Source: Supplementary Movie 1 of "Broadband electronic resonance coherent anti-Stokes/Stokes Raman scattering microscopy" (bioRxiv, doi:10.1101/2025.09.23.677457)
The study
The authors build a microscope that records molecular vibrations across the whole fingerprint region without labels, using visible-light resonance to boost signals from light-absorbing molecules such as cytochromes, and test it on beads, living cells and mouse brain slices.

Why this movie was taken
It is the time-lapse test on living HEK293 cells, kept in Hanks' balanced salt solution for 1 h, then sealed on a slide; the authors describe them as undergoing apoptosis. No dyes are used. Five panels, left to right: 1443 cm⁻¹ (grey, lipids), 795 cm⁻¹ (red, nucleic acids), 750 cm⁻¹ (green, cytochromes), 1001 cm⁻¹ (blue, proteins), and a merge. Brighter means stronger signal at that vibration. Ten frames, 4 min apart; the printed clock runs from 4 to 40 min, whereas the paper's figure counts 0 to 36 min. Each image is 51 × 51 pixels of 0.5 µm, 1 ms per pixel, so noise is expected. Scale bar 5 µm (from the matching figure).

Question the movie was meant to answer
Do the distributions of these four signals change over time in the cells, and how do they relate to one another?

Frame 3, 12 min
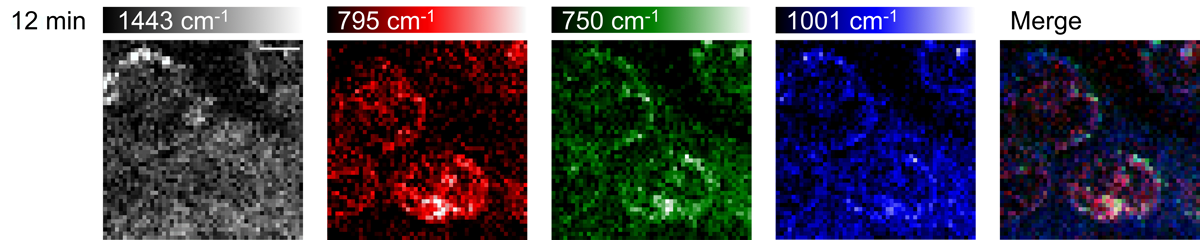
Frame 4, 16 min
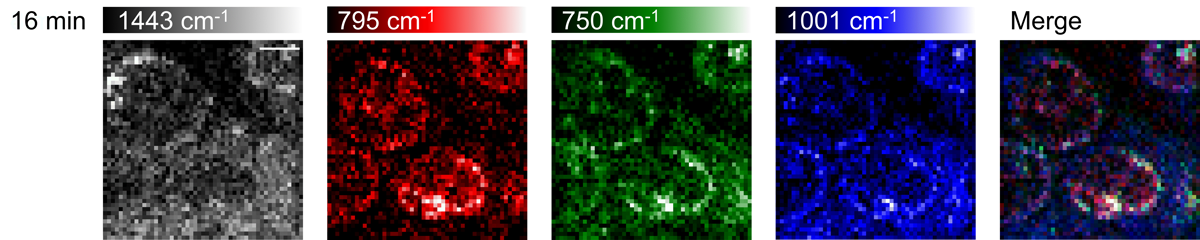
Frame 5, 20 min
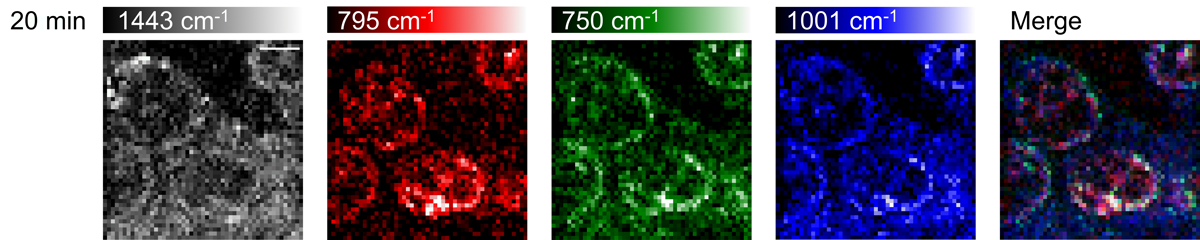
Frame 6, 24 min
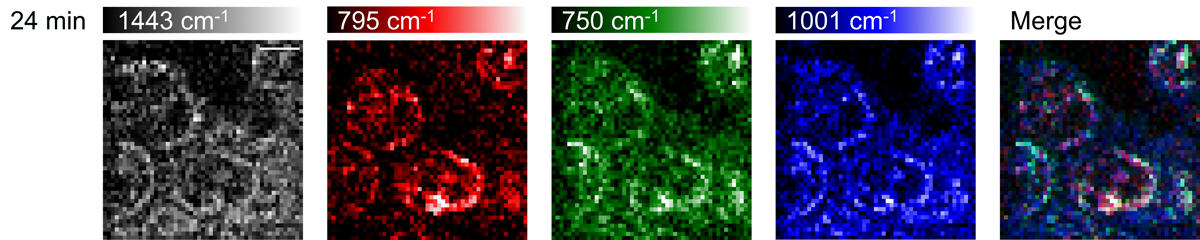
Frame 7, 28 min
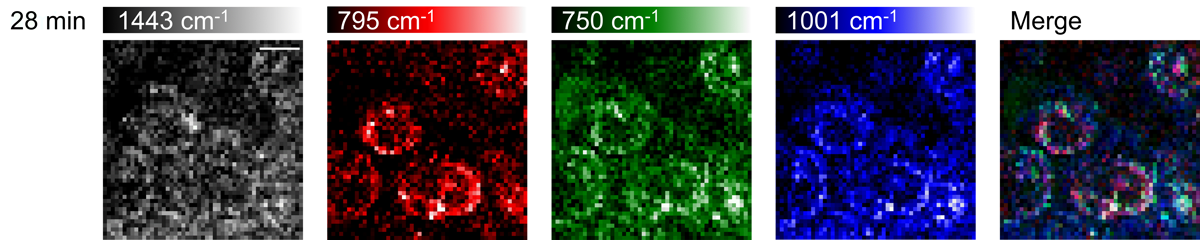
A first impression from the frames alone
A nuclear clump shared by nucleic acid, protein and the cytochrome band, which dwindles without the nucleus shrinking. Frames: from 12 to 24 min a clump about 3.5 µm across is the strongest nucleic acid feature, with matching protein and cytochrome-band signal and no clear lipid peak until a modest rise at 24 min. It loses more than half its area at 28 min and is a remnant at 32 min, while the nucleus stays about 10.5 µm wide. Knowledge: nucleoli are rich in RNA and protein, and stress or apoptosis can disperse or segregate them. Inference: this may be a nucleolus disassembling, or chromatin packed against the envelope. The cytochrome-band component is unexplained: DNA/RNA or tryptophan overlap, a mitochondrion pressed against the envelope, or heme protein binding there. A change of plane could remove it too.

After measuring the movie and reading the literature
Nuclear clump dims as the field shifts
In one nucleus of one stressed-cell movie, a dense patch at the edge is bright for four frames and then dims by about 29%, but the whole field shifts in that same interval and DNA has its own band near the 'cytochrome' wavelength, so neither a dissolving nucleolus nor a heme-rich body is shown.

The deciding tests, a full spectrum of the clump and a z-stack, cannot be run from this movie, and one test of mine came out against a clump-only loss. So the meaning of this event stays open.

What is seen: one nucleus of the four I measured carries a patch of about 3 x 3 um on its lower edge. In 4 of 4 frames from 12 to 24 min it is stronger in nucleic acid signal than any of 171 same-shape sites in that nucleus, at a fixed pixel. Protein and 750 signals peak within 1-2 pixels of it, and random noise in 795 and 750 is not shared. From 24 to 28 min it drops 29% while the median of the other sites is unchanged, and its area above a fixed level falls from 6.0 to 3.25 um2, then 1.0.

What spoke against the first description: the patch is still the brightest site at 28, 32 and 36 min, so it dims rather than vanishes. It may have been present, weakly, at 4 and 8 min (margins of 2-7%). Compared by rim sector, its fall lies within the frame-to-frame scatter. The nucleus keeps its width but flattens from 8-8.5 to 7 um by 32 min.

Two problems limit interpretation. All 5 windows shift down by 0.5-1 um in exactly the interval of the fall, so a patch leaving the optical section would look the same. And the '750 cytochrome' band is not exclusive: cellular DNA has a 749 cm-1 band and the paper's nucleic-acid-rich region has a shoulder there. After regression on nucleic acid and protein the clump keeps unusual 750 signal in only 2 of 4 bright frames, so heme is neither shown nor excluded.

Inference: I favour condensed chromatin at the envelope (about 50%), because the 795 rim-to-interior ratio is higher at 16 min than before in 4 of 4 nuclei, although not lastingly in the upper one. A nucleolus is the main rival (about 25%), helped by the possible precursor. Cause and mechanism are untested, and nothing here extends beyond this nucleus.

Chromatin moving to the envelope under nutrient or energy loss and in apoptosis is known, and nucleoli and envelope heterochromatin have been imaged in living HEK293 cells by coherent Raman. The source paper already reports the condensation and the 795/750 overlap and displays the clump in Fig. 3c. Only the time course of one clump is left, and it is confounded.

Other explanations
IDENTITY
1. Nucleolus, with or without attached heterochromatin, about 25%. For: nucleoli of 3-5 um are rich in RNA and protein; the paper sees 795 in nucleoli; weak precursor at 4-8 min. Against: no RNA-specific 813 cm-1 map; the precursor margin is only 2-7%.
2. Heme-rich nuclear body, about 5%. For: 750 excess in 2 of 4 frames. Against: absent in the other 2; no second heme band mapped.
3. Mitochondrion pressed on the envelope, about 5%. Against: would not be the strongest nucleic acid feature.
4. Reconstruction or other effects, about 15%: maps are Tucker-decomposed two-wavenumber differences. Against: near-zero 795-750 background noise correlation. Systematic spectral leakage is not tested by that correlation.

CAUSE OF FADING
5. Section change, cell roll or stage step, about 50%. For: 5 of 5 windows shift in that interval; the upper nucleus's fitted diameter drops from 12.5 um (at the fit's cap) to 8.5 um. Against: median of other sites in the lower nucleus is unchanged.
6. Real redistribution or disassembly. For: the same unchanged median. Against: coincides with the shift; remains the brightest site to 36 min.
7. General dimming alone: unlikely, because the median of other sites holds while the clump falls.

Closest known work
Nearest: PMC13426426 (opened), the published source. Same movie, condensation and 795/750 co-localization stated. Left as new: only the time course of this one clump, which is confounded by the shift.
PMC9759543 (opened in passages): Raman maps of DNA, RNA and protein; nucleoli 3-5 um; DNA 729/749/785, RNA 783/813 cm-1. No dying-cell time course in the passages read.
PMC6761141 (opened in passages): multiplex CARS of living HEK293; nucleoli and envelope heterochromatin. CH region, no stress.
PMC4635527 (opened in passages): 1 h oxygen and nutrient deprivation condenses chromatin below the envelope; HL-1 cells, super-resolution, reversible.
PMC3694102 (opened in passages): chromatin compaction within 10 min of ATP depletion in HeLa.
PMC4223357 (opened in passages): apoptotic condensation held at a 'rim stage' by a caspase inhibitor.
PMC10582448 (opened; one relevant passage returned) and PMC11568366 (not opened, search abstract only): cytochrome c and histone chaperones.
PMC3252932 (Okada 2012): could not be opened.

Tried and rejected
My earlier statement that no clump precedes the rim: withdrawn, the site is nominally brightest at 4 and 8 min. My earlier statement that the loss is selective relative to the rest of the rim: withdrawn, the sector test did not support it and one rim mask contradicted it. Clump against the median of other nuclear sites still holds. Ellipse width: capped, not used. Shared random noise between 795 and 750: rejected. Saturation: at most 3 pixels per 795 panel. DNA against RNA against heme: not testable from four maps. Staging searches returned no directly matching paper except the rim-stage passage in a check.

